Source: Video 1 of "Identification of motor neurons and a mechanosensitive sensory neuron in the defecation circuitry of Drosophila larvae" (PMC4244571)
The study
The authors film movements of the hindgut (the last part of the intestine) and anal sphincter in living Drosophila larvae, and study which neurons take part in controlling defecation.

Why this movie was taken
It is part of the basic description of the behaviour, before any neurons are manipulated. The larva body wall is transparent, so gut contents can be seen from outside. A larva fed yeast with blue food dye was placed lateral side up on a slide. The methods describe third-instar larvae fed dyed yeast paste for 2 h (FD&C blue 1 and red 40), then mounted between cover glasses. No genotype or neural treatment is stated for this movie. Single colour view, no fluorescent marker; the dark blue is dyed food or feces inside the intestine. No gut parts are labelled in the frames. The red clock runs from 00:00:00 to 00:04:14, apparently h:min:s; many frames are repeats. No scale bar is visible.

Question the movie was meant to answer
How do the gut and its dyed contents move over time, is any material expelled, and if so when and how often?

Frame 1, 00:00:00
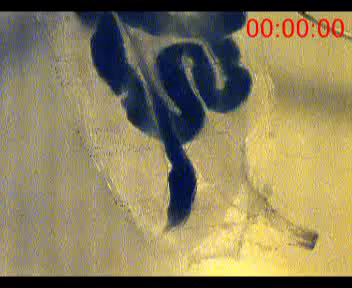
The hind end of a Drosophila larva holds the last stretch of its digestive tube, which must store waste and then release it on cue. Dyed food marks the lumen, so the dye outlines what the gut contains rather than its wall. The thick, packed loops are probably midgut, where food is digested and absorbed. A narrower tube, probably the hindgut, crosses them and runs back to a swollen terminal segment, likely the rectum, which tapers toward the ventral body wall where the anus should lie; the posterior spiracles project from the tail on the opposite, dorsal side.

In insects, visceral muscle around the hindgut squeezes contents backward in peristaltic waves, while a ring of sphincter muscle keeps the anus shut. Expulsion needs the two coordinated: pressure from above and relaxation at the exit. In other work, motor and sensory neurons contribute to such control, but this movie records the unmanipulated behaviour.

At the start the gut is loaded and holding. Dye fills the hindgut continuously into the bulging terminal segment, then fades to a fine point just inside the body wall, with no dyed material outside. That fits a closed sphincter retaining feces, although one frame cannot show whether the wall is contracting.

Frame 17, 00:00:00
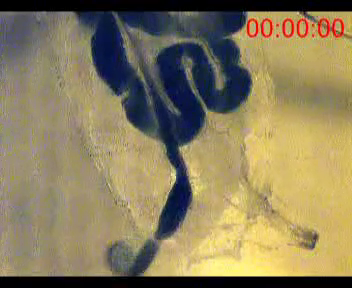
The larva defecates: the anal sphincter must have opened, and feces leave through the ventral body wall where the dye tapered before, confirming the anus there. A small plug emerges first, then a longer cord with a paler, rounded mass beside it, probably the earliest material folding over as more is pushed out. All this happens before the clock leaves its first second, so a fast muscular act is more likely than slow leakage.

The force seems to come from the hindgut itself. The tube narrows just above the rectum, while the rectum slims and its lower end shifts toward the anus, as expected if circular muscle squeezes the contents and longitudinal muscle or moving feces draws the rectum backward. The midgut loops and body outline barely change, which argues against whole-body compression. The rectum still holds much dye, so emptying is partial so far. The thin neck at the anus could be a stretched open passage or a sphincter starting to pinch the cord.

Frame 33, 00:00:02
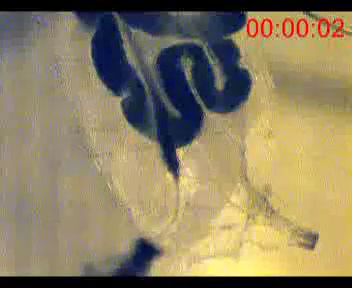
The rectum empties completely, and the order of events shows a peristaltic wave running toward the anus. The squeeze starts where the tube had already narrowed above the rectum: the lumen there closes to a thread, cutting the rectal feces off from the column above. The closed zone then lengthens backward, pressing the remaining bolus into a short plug and out through the anus, leaving a thin, pale, nearly dye-free tube. Circular muscle contracting in sequence, and staying contracted behind the bolus, would explain why feces do not slip back.

Because feces kept passing through the narrow neck at the anus, that neck was an open passage rather than a sphincter cutting the cord early. The dark mass now lies outside, just beyond the body wall, and the sphincter may be closing, though its muscle cannot be seen.

Expulsion finishes within about two seconds, then movement nearly stops. The column upstream ends in a point at the constriction, so the larva releases one rectal load and retains the rest.

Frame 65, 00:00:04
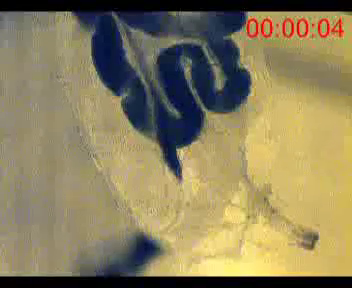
The hindgut has moved from expelling to holding. Over about two seconds no further feces leave, and the rectum stays almost free of dye as a thin, faint tube. The retained column still ends in a point at the constriction above it. Its tip may creep slightly toward the anus, but too little to call refilling.

An emptied rectum with a loaded column just upstream implies something still blocks flow, most simply circular muscle that remains contracted after the wave has passed. A lack of pressure from upstream could also explain it, since the probable midgut loops keep their shape and show no push of contents backward. The expelled mass stays beside the anus and its edges soften, probably as feces loosen in the surrounding fluid, although defocus could look similar. With nothing left in the rectum to leak, these frames cannot show whether the sphincter has closed.

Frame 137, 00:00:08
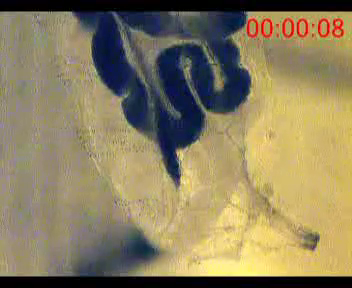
The hindgut stays in its holding phase, but the block above the rectum is starting to yield. The tip of the retained column advances slowly and steadily toward the anus over these four seconds, which supports the slight creep suspected earlier. It covers only a small fraction of the rectum's length, far slower than the expulsion, and the rectum beyond remains a faint tube almost free of dye.

Because the tip still tapers to a point, the lumen ahead of it is probably still narrow, with circular muscle relaxing gradually from the upstream side and letting contents seep in. Gentle pressure from above, or the whole tube lengthening after the contraction, could move the tip as well. The midgut loops hardly change, so no strong push from there is evident.

No new feces emerge. The expelled mass pales and blurs beside the anus, consistent with dye and feces dispersing in the fluid. Sphincter state remains unreadable while nothing reaches it.

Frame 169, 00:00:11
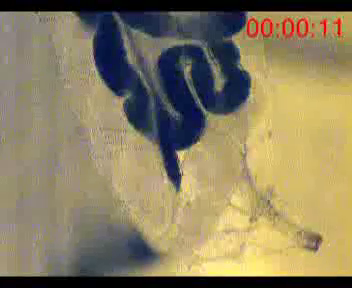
The hindgut is still holding, and the retained column gains very little ground over these three seconds. Its tip lies slightly nearer the anus, but the midgut loops and the posterior spiracles also shift a little, so part of that displacement is the body or the whole gut moving rather than contents flowing through the lumen. The end of the column looks slightly fuller and blunter than before. If real, that would fit circular muscle just behind the tip relaxing and letting the lumen widen, although the change is near the limit of what this image can resolve.

The rectum ahead remains a faint tube without a dyed bolus, so refilling has not begun in earnest. No squeezing wave is visible, and no new feces appear at the anus. The slow pace suggests the tube is recovering from its contraction rather than preparing an immediate second expulsion. Outside, the earlier feces remain a diffuse smear beside the body wall.

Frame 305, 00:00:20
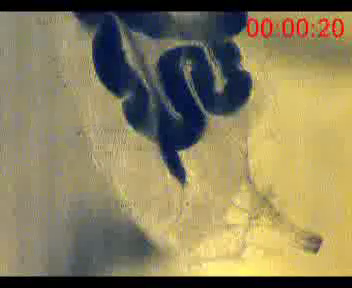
The hindgut is still holding, but it is not inert: the end of the retained column swings toward the dorsal side and draws back slightly from the anus. Most of the swing comes early and then levels off, while the neighbouring probable midgut loops barely move, so the tube itself is probably bending or shortening. Uneven tone in the longitudinal muscle could do this, as could elastic recoil or a gentle pull from surrounding tissue.

The column ends shorter and blunter, as if the same contents now sit in a slightly wider lumen, which would fit circular muscle relaxing locally. Because the tip has lost a little ground, my earlier reading that the block was yielding and letting contents seep backward is weakened; that creep may have been tube movement too.

The rectum remains a faint, nearly dye-free tube, with no wave or new expulsion. The old feces keep fading outside, probably by dispersing.

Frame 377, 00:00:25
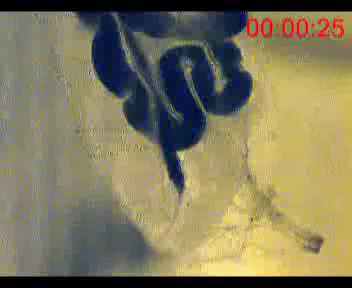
The hindgut stays quiet for about three seconds, then stirs: over the last two, the retained column lengthens toward the anus and swings back ventrally, undoing the earlier retreat. The neighbouring probable midgut loops stay almost still, so this movement belongs to the hindgut rather than to the whole body.

The column becomes slimmer as it lengthens, especially where it emerges from beside the last loop. A mild squeeze by circular muscle could produce this by displacing contents toward the tip. Relaxing longitudinal muscle would also do so, letting the tube become longer and thinner without any flow inside it. The dye cannot separate these, but such back-and-forth movement suggests that muscle tone in the resting hindgut is fluctuating, not simply recovering.

The rectum ahead is still a thin, almost dye-free tube curving to the anus, and the column still ends in a point. The barrier therefore probably holds: the rectum has not refilled, and no new feces emerge.

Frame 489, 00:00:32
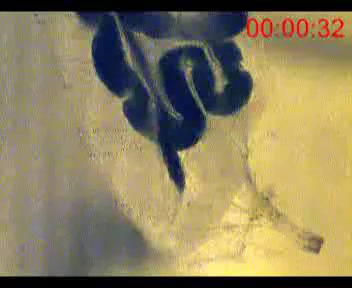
The hindgut goes on holding its contents, with only a weak continuation of the back-and-forth movement seen before. Over these seven seconds the end of the retained column leans slightly dorsally, then comes most of the way back, while the probable midgut loops stay in place. The column ends with nearly the same length and width, so there is no net transport toward the anus.

A small sway without advance fits low, fluctuating tone in the hindgut's longitudinal muscle better than a peristaltic squeeze, though passive tugging by surrounding tissue is also possible. It supports reading the earlier lengthening as the tube changing shape rather than the start of refilling.

The rectum beyond shows no dyed bolus, and its faint outline is harder to follow. About half a minute after the expulsion, the larva has neither reloaded the rectum nor released more feces, so whatever keeps the column upstream still holds.

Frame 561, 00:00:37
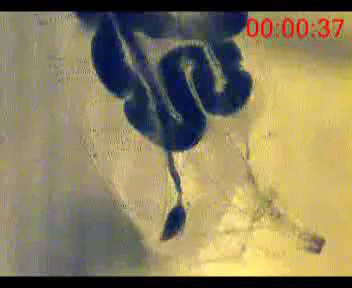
The hindgut now reloads the rectum, 30-odd seconds after the first expulsion, with a peristaltic wave of its own. Over the first two seconds the tip of the retained column edges toward the anus. The column then thins beside the last midgut loop while its end swells into a spindle, so contents are really being transferred, unlike the earlier lengthening and swaying. Circular muscle probably contracts behind the bolus while the wall ahead relaxes and widens to receive it.

The final second is fastest: the bolus slides into the rectum, trailing only a narrow dyed strand that nearly pinches off just above it. The block that held the column has therefore given way. The midgut loops barely move, so the drive is again probably local to the hindgut.

The bolus tapers just inside the body wall with no fresh feces outside, which fits a sphincter still closed, though the wave may simply not have reached the anus yet.

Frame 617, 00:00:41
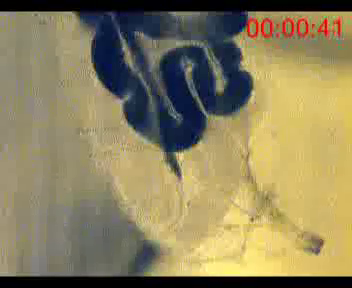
The larva defecates a second time, about 37 seconds after the first, and the reloading just described turns out to be the opening of this expulsion rather than a return to storage. The lumen behind the bolus closes to a thread, separating it from the retained column, and the bolus slides to the anus while a thin cord already emerges through the body wall. The sphincter must therefore have opened as the bolus arrived. Within about another second the whole load is outside and the rectum is a pale, nearly dye-free tube, so circular muscle probably contracted in sequence right down to the exit. The midgut loops stay still, again pointing to a local drive.

The aftermath resembles the earlier one, because the retained column again ends in a point and draws back slightly while the rectum eases away from the anus, probably by recoil or longitudinal tone. One thing differs: the column left behind is only about half as wide as after the first expulsion, so the hindgut just above the rectum has given up much of its store. The similar sequence suggests a coordinated motor program, with wave and sphincter opening matched in time, though what triggers it cannot be seen here.

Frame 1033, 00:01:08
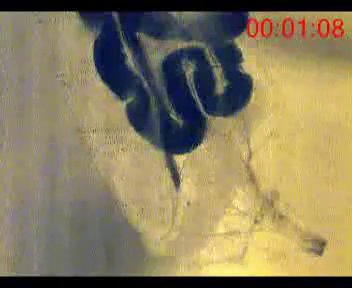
The hindgut has returned to holding after the second expulsion, and over 27 seconds it slowly brings the retained column back toward the rectum. The column's tip advances for the first 14 seconds or so, draws back by 00:00:59, then advances again and ends nearer the anus. The probable midgut loops shift only slightly, so most of this movement belongs to the hindgut.

The column keeps roughly its width while lengthening, which suggests some contents may be entering a gradually relaxing lumen. Lengthening of the tube itself could contribute, and the reversal suggests fluctuating muscle tone rather than a steady squeeze. The tip still ends in a point and the rectum beyond remains a thin, pale tube curving to the anus, so the barrier holds.

The earlier feces fade outside, probably dispersing, and no fresh load appears. About half a minute after defecating, the larva has restored a column upstream but not started another wave.

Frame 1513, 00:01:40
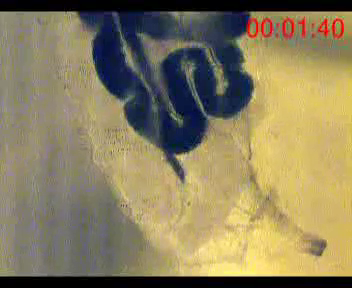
The hindgut keeps holding, about a minute after the second expulsion. That is already longer than the 37 seconds between the first two, so defecation does not follow a fixed short rhythm. For roughly 16 seconds the retained column barely changes. Between 00:01:24 and 00:01:29 it swings dorsally and its visible part shortens, then it stays there to the end.

The faint rectum shifts the same way, and the ventral body wall around the anus also seems to change contour, while the probable midgut loops and spiracles hardly move. The rectum is anchored at the anus, so local body-wall muscle may be pulling on it. Shortening of the hindgut's own longitudinal muscle is the alternative. This makes tugging from outside a more serious explanation for the earlier sways, which I attributed mainly to hindgut tone.

The column still ends in a point, without a bolus, squeezing wave or fresh feces beyond it, so the barrier upstream of the rectum persists.

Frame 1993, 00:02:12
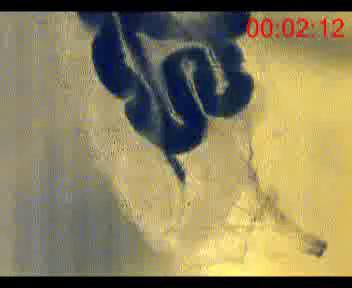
The larva defecates a third time, about 84 seconds after the second expulsion, but the load is small. From about 00:01:50 the retained column swings ventrally and lengthens toward the anus, and just before 00:02:00 it stretches fastest and thins beside the last midgut loop. At 00:02:00 a little dyed plug separates from its end, joined by a narrow thread, and crosses the rectum in about a second. It leaves a small dark smudge just outside the anus by 00:02:02, which then fades. The plug covers only about a seventh of the area of the second load, so the propulsive wave ran to completion on very little material.

The rectum straightens toward the anus and the body wall there creases as the plug passes, which fits the anus opening, perhaps with help from body-wall muscle. The midgut loops move very little, so the squeeze is again probably local circular muscle. By 00:02:03 the column has pulled back, leaned dorsally and become blunter, ending close to where it started, with the rectum pale again. It then holds to the end.

A slender column was therefore no bar to a complete wave, although it supplied little to expel.

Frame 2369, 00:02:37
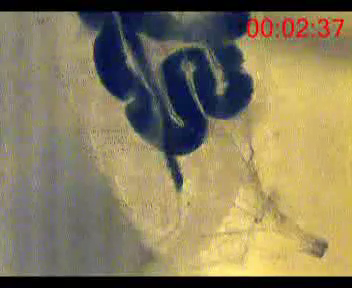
The larva defecates a fourth time, only about 34 seconds after the third expulsion. For roughly 17 seconds the retained column barely moves, then from about 00:02:29 it advances toward the anus and swings ventrally. By 00:02:34 its end is a swollen spindle and the part beside the last midgut loop has thinned, as in the second defecation, so circular muscle is probably squeezing contents ahead of it. At 00:02:35 a bolus pinches off into the rectum, trailing a thread, and by 00:02:36 it is passing through the anus. At the end a diffuse dark patch lies just outside, beside an apparent dent in the body wall.

The whole passage through the rectum takes about a second, as fast as the larger expulsions, although this load covers only about a third of the area of the second. Speed therefore seems to belong to the wave rather than to the amount carried. The midgut loops hardly move.

Behind the bolus the lumen closes, the rectum turns pale, and the column draws most of the way back, ending slightly longer and wider than it began. That fits contents having moved in from upstream while the terminal load was leaving.

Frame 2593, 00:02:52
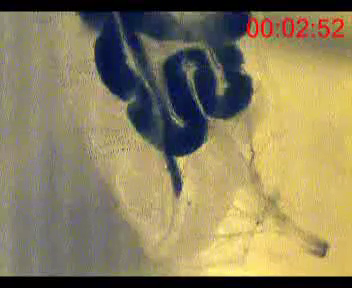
The hindgut returns to holding after the fourth expulsion, and the retained column regains ground. Its tip advances mainly in the first three or four seconds, then gains only a little more over the rest of the interval, while the probable midgut loops keep their place. It ends longer and a little fuller. Contents moving into a lumen that relaxes after the wave would explain this. Lengthening of the filled tube would too, and the dye cannot separate them.

The pale rectum meanwhile swings ventrally and takes a smoother curve, and the dark patch of new feces outside the anus fades, probably by dispersing. Local body-wall muscle has perhaps relaxed, letting the anchored rectum move with it, so part of the column's lean may be passive.

The column still stops at a tapered end with no dyed bolus beyond it. Neither a propulsive wave nor a new expulsion has begun, so this early step followed by a plateau looks like restocking and storage rather than the fast transfer that opens a defecation.

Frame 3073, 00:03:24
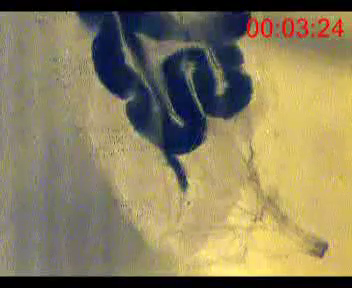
The hindgut is still holding about 48 seconds after the fourth expulsion, and it loses most of the advance described just before. Within the first six seconds the retained column swings dorsally and its tip draws back from the anus, then it stays close to that position for the remaining 26 seconds. Because the ground was lost so easily, at least part of the earlier advance is better read as the filled tube changing length or angle than as lasting seepage into a relaxing lumen.

The pale rectum swings dorsally with the column and loses its smooth ventral curve, while the probable midgut loops barely move. That fits renewed pull by body-wall muscle near the anus, although shortening of the hindgut's own longitudinal muscle could add to it. The dorsal posture then persists, suggesting sustained tone rather than a passing twitch.

The column still ends at the same barrier: no bolus separates, no squeezing wave follows, and no fresh feces emerge.

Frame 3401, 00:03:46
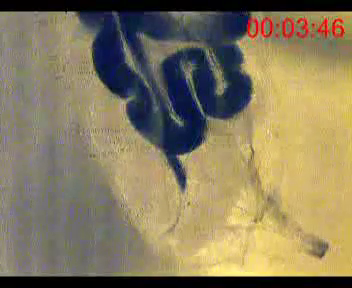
The hindgut starts another transfer, about 54 seconds after the fourth expulsion, but this one fails. From about 00:03:27 the retained column lengthens toward the anus; by 00:03:30 its end has swollen into a spindle and the part beside the last midgut loop has thinned, as in the opening of the earlier defecations. Circular muscle has therefore probably begun squeezing from behind. At 00:03:31 the column draws back instead of releasing a bolus, and by about 00:03:34 it is near its starting length, where it stays.

The barrier was not wholly tight. As the column retreats, a thin dark thread appears along the rectum toward the anus and remains there, and its tint suggests a trace of dyed contents rather than the bare tube wall. The lumen ahead probably opened too little for a bolus, or the squeeze was too weak.

The rectum swings ventrally into a smooth curve, ending the dorsal posture, and largely keeps it. Relaxing body-wall muscle near the anus could explain this, but the column's retreat without the rectum suggests that hindgut muscle also acts on its own. No fresh feces are visible outside.

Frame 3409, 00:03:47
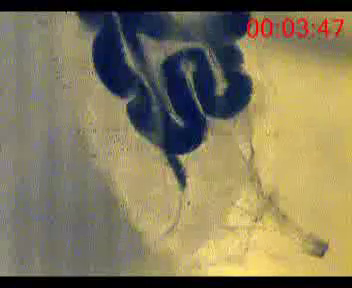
The hindgut is still holding, and nothing measurable happens over this second. The retained column keeps its length and taper beside the last midgut loop, the rectum keeps its smooth ventral curve with the faint dyed thread inside it, and no bolus or fresh feces appear.

A second is enough to be informative here, because in all four expulsions so far the contents crossed the rectum within a second or two. No propulsive wave is therefore under way, and the failed transfer of 00:03:31 has not yet been followed by a stronger one. The lumen above the rectum probably remains closed by circular muscle tone, although too little pressure from upstream would look the same.

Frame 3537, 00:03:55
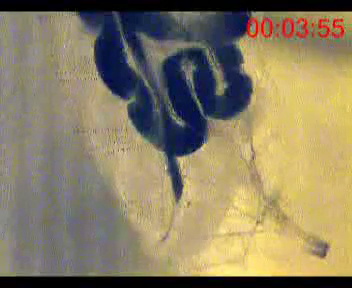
The hindgut is still holding, but the retained column again reaches toward the anus, and this time it keeps the gain. It barely moves until about 00:03:49, then extends and swings ventrally over the next three seconds. From there it changes little and ends roughly a quarter longer beyond the last midgut loop. The midgut loops keep their place, so the movement belongs to the hindgut.

The column does not thin as it lengthens, and its end looks slightly fuller than the part beside the loop. That fits contents being pushed weakly into a relaxing lumen, but filled tube sliding out from beside the loop would look similar. The pale rectum straightens at the same time, which could reflect longitudinal relaxation upstream or traction from the anal end.

Unlike the brief attempt at 00:03:31, this extension has not reversed, so the hindgut may be moving closer to reloading. Even so, the column still tapers to a point, no bolus separates, and no fresh feces emerge.

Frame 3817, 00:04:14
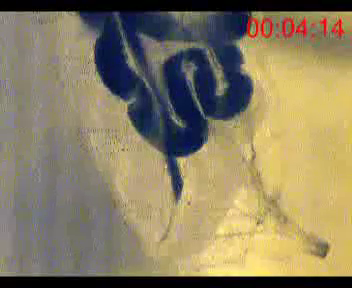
The hindgut attempts one more transfer and again falls short. At the start the retained column stretches further toward the anus and by 00:03:56 thins beside the last midgut loop while its end swells, completing the build-up of the preceding seconds. By 00:03:58 the tip has dropped back without releasing a bolus. This resembles the failed attempt about 26 seconds earlier: circular muscle probably squeezed the column, but the lumen ahead did not open enough or the push was too weak.

The column then shortens further and swings dorsally by about 00:04:01 while the rectum bows with it, and from 00:04:04 it reaches back toward the anus, ending at almost its starting length. The probable midgut loops barely move. A faint dyed thread still lies along the rectum, so a trace of contents has not been cleared, and no fresh feces appear.

The larva therefore expels feces four times, at the start and near 00:00:38, 00:02:01 and 00:02:36, and then makes two waves that stall above the rectum. Release here apparently requires the squeeze to be followed by passage through the lumen ahead; what decides between a complete and a stalled wave cannot be seen.

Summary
The larval hindgut works as a store and a pump. It holds a dyed column above the rectum, then moves one load through the rectum and out of the anus. Circular muscle probably supplies the squeeze, and the sphincter must open as the load arrives, though neither muscle is visible. At 00:00:00 the rectum is full; feces emerge within the clock's first second, and by 00:00:02 the rectum is empty. From about 00:00:32 the column advances, thins behind a swelling bolus, and a second load leaves by 00:00:38, after which the column is only about half as wide. Two smaller loads follow by the same sequence: a tiny plug out by 00:02:02 and a larger one at 00:02:36, covering about a seventh and a third of the second load's area. Each load crosses the rectum in about one to two seconds, and the probable midgut loops barely move, so the drive seems local to the hindgut. Between expulsions the column creeps and sways. Two later waves, near 00:03:31 and 00:03:57, swell the column's end but stall; after the first a faint dyed thread remains in the rectum.

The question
The movie answers the question clearly for this larva, but only partly for rhythm. Dyed material is expelled four times in 4 min 14 s: from 00:00:00, and near 00:00:38, 00:02:01 and 00:02:36. The gaps are about 37, 84 and 34 seconds, and then nothing leaves for more than a minute and a half. The frames at 00:00:00–00:00:02 and 00:00:36–00:00:38 show the two large expulsions; those at 00:02:00–00:02:02 and 00:02:34–00:02:37 show the small ones, which are easy to miss because each bolus is inside the rectum for only about a second. Three intervals in one larva cannot define a normal frequency, and sphincter opening is inferred from passage of feces.

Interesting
1. Column fullness does not simply decide release. A slender column gave the small third expulsion, while slightly wider columns near 00:03:31 and 00:03:57 did not release a bolus. Fullness may set load size more than timing. Confidence is low: one larva, with possible changes in angle. Column width and load size could be measured over many defecations, and the hindgut distended artificially.

2. The two stalled waves look like openings of defecation that end early. Including them, attempts after the second expulsion come roughly 84, 34, 55 and 26 seconds apart, so a recurring drive may be gated at the lumen or exit. In another movie of this paper a sensory neuron at the anus of a wild-type larva shows six calcium rises about 22–39 seconds apart, which would fit recurrent anal opening. Confidence is moderate that the waves stall, low for the gate. Imaging motor neurons, hindgut muscle and dye together would test it.

3. The rectum bends and the nearby body wall shifts during some sways, as near 00:01:26, without any expulsion. Body-wall muscle may pull on the anchored rectum. Confidence is moderate for the joint movement, low for its cause. Calcium imaging of body-wall and hindgut muscle together, or isolated hindguts, could separate the sources.

